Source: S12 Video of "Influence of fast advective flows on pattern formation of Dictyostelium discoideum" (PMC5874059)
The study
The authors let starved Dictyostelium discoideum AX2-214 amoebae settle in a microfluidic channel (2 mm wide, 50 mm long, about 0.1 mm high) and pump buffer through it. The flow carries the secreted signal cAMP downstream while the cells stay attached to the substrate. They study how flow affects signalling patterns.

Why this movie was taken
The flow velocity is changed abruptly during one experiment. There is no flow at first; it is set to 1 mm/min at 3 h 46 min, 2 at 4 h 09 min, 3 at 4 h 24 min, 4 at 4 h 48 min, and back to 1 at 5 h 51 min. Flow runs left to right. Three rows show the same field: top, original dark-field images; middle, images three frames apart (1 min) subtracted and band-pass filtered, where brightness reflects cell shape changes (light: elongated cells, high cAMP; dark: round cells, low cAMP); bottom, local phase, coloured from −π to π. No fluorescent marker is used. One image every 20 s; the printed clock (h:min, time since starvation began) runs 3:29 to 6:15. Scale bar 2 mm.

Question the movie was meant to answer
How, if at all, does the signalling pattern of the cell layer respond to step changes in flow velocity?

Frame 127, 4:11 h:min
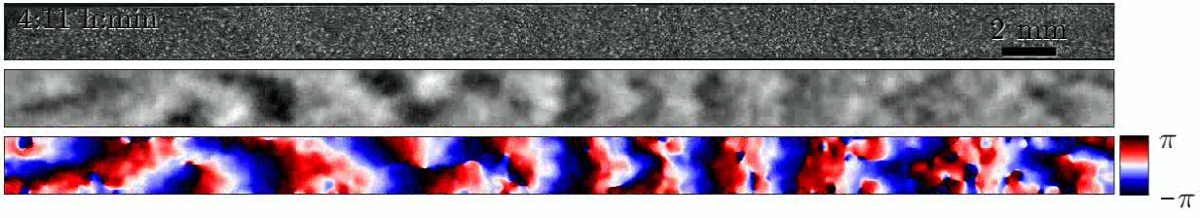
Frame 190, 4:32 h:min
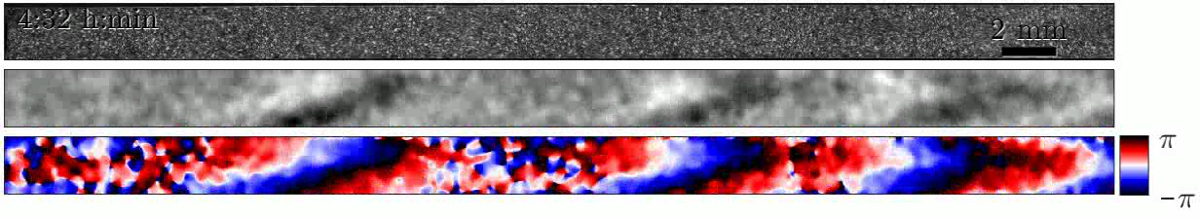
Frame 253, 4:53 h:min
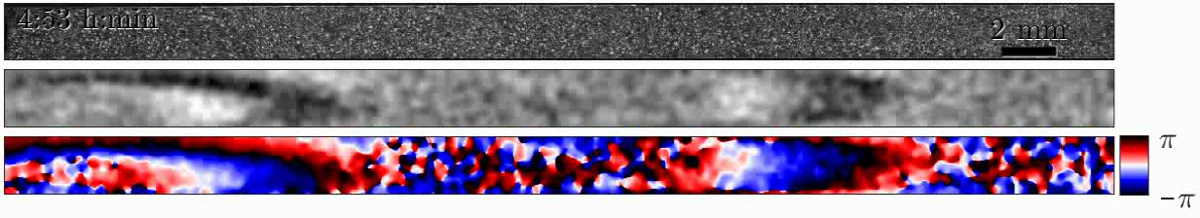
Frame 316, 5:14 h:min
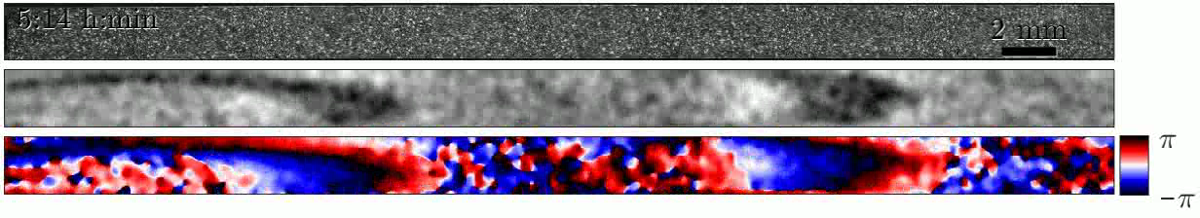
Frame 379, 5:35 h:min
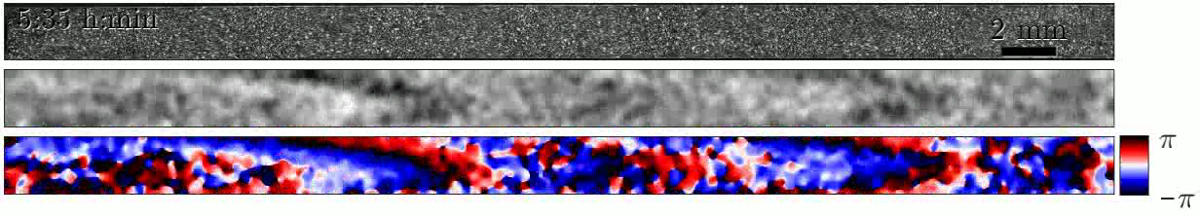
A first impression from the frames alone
Front obliqueness seems to scale with flow, like a kinematic cone set by a flow-independent sideways relay speed. Oblique fronts crossing the 2 mm width look longer at each speed: roughly 4-5 mm at 2 mm/min (4:21), 7-8 mm at 3 mm/min (4:30), and 9-12 mm at 4 mm/min (4:53-5:14). These are rough contact-sheet readings. Flow speed times width over arm length then gives a sideways speed of roughly 0.7-0.9 mm/min in all three cases. That is somewhat above the 0.4-0.7 mm/min read in the notes. A wave entering at one side, carried at flow speed while cells relay it sideways by diffusion, would make this shape, and it would blunt downstream as the lagging side catches up, as seen. If so, one frame measures the diffusive relay speed while flow sets the axial speed. The notes treat the arms as sideways recruitment but do not report this scaling.

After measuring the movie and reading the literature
Sideways wave speed barely changes with flow
In a layer of signalling amoebae under flow, waves stretch more at faster flow because they still spread sideways at about half a millimetre per minute, a result the paper already plots for flows of about 5–25 mm/min.

Amoebae in this channel relay a cAMP wave while buffer carries the signal downstream. The finding says that oblique fronts lengthen with flow because sideways relay is constant, so one frame would give relay speed.

What went against it comes first. Sideways speed is not strictly constant: it drifts from 0.63 mm/min at flow 2 to 0.39 at flow 15 (Spearman −0.71, p = 0.11). In the first 3 mm of this movie it differs between flows 2 and 4 (0.63 against 0.43). The estimates at 2 and 3 mm/min rest on two and one time windows. Speed and clock time rise together here, so age cannot be separated.

The lengthening itself is real in selected frames: about 4 mm at flow 2, 5–7 at 3, 10–13 at 4. But three of the four long fronts at 4 mm/min are cut by the left edge, they do not span the full width, and a later front at the same flow measures only 2.7 mm. The slant also reverses during the run.

Measured directly from delays between rows, and checked on synthetic waves, sideways speed in the first 6 mm is 0.63, 0.52, 0.53, 0.49, 0.52 and 0.39 mm/min at flows of 2, 3, 4, 5, 10 and 15. The window median lies between 0.35 and 0.65 in 72 of 93 windows. So it changes at most 1.6-fold while flow changes 7.5-fold, and does not rise. Three of four other movies agree; at 0.5 mm/min fronts are almost planar and 0 of 16 windows fit, so that movie does not test it.

The cone does not survive. Arms do not travel at flow speed: they outrun it in 11 of 11 windows at 4 mm/min and 29 of 30 at 5, though in 0 of 2 at 2. The one-frame formula gives 0.19 to 0.67 mm/min along the same arms, and front-normal speed in the fluid frame falls downstream. The simplest account is that waves spread sideways from an off-centre start near their ordinary speed, flow draws that delay out, and lagging arms catch up. Diffusive relay is inferred, not tested. A flow-profile cause is unlikely from the calculated profile, which was not measured.

The paper already has the central result: Fig 4b shows flat transverse speed near 0.45 mm/min over about 5–25 mm/min, and its text explains stretched and half-parabolic waves this way. Fig 13, for this experiment, shows only the axial direction. What remains is a sideways component at 2–4 mm/min and the catch-up of arms, both modest.

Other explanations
1. Uneven velocity profile. For: not measured in the movie. Against: calculated profile is flat except about 50 µm at each wall; the slant reverses in one run; arms blunt downstream. 0.05.
2. Passive carriage of an inlet delay without relay downstream. For: fluid-frame normal speed drops to 0.1–0.15 by 10–18 mm; at Vf 2 arms do not outrun nominal flow (0/2). Against: arms outrun flow in 11/11, 29/30, 24/26 windows at Vf 4, 5, 10. As a partial contributor 0.3; alone 0.1.
3. Phase waves between independently cycling cells, which can appear faster than flow. Not excluded near the inlet here; the paper argues for trigger waves from its on-off experiment. 0.1.
4. Age or starting site. Speed and clock time rise together in this one run; length changes at constant 4 mm/min show that site or age affects length. Cannot be separated here; as sole cause of the length trend 0.1.
5. Selection by my own cut-off. It removes apparent speeds above 0.91 mm/min and so favours similar medians. With looser and stricter cut-offs values shift by about 0.1, but no version rises with flow. 0.1 that it hides a real increase.

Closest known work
PMC5874059, the source paper (opened): same central result, same explanation of stretching. Differs: separate runs at about 5–25 mm/min, no arm length or local arm speed. PMC10244366, autocatalytic flow chemistry (opened by keyword only, a check: no match for front velocity, parabolic or front shape): no evidence that it has this result. The paper's reference 15 on lower flow rates was not found in the open library and not checked.

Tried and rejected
Global phase gradients and local plane fits of arrival times were noisy or selection-biased; replaced by lag correlation with a synthetic control. First contour attempt followed the wrong phase; redone. A constant normal speed in the fluid frame was tested and failed. Not possible: other channel widths, measured velocity profile, same-age comparison of flow speeds, and replicate jump experiments. Not done: no-flow speed at the same age (S1 Video unopened; the paper's value used instead).

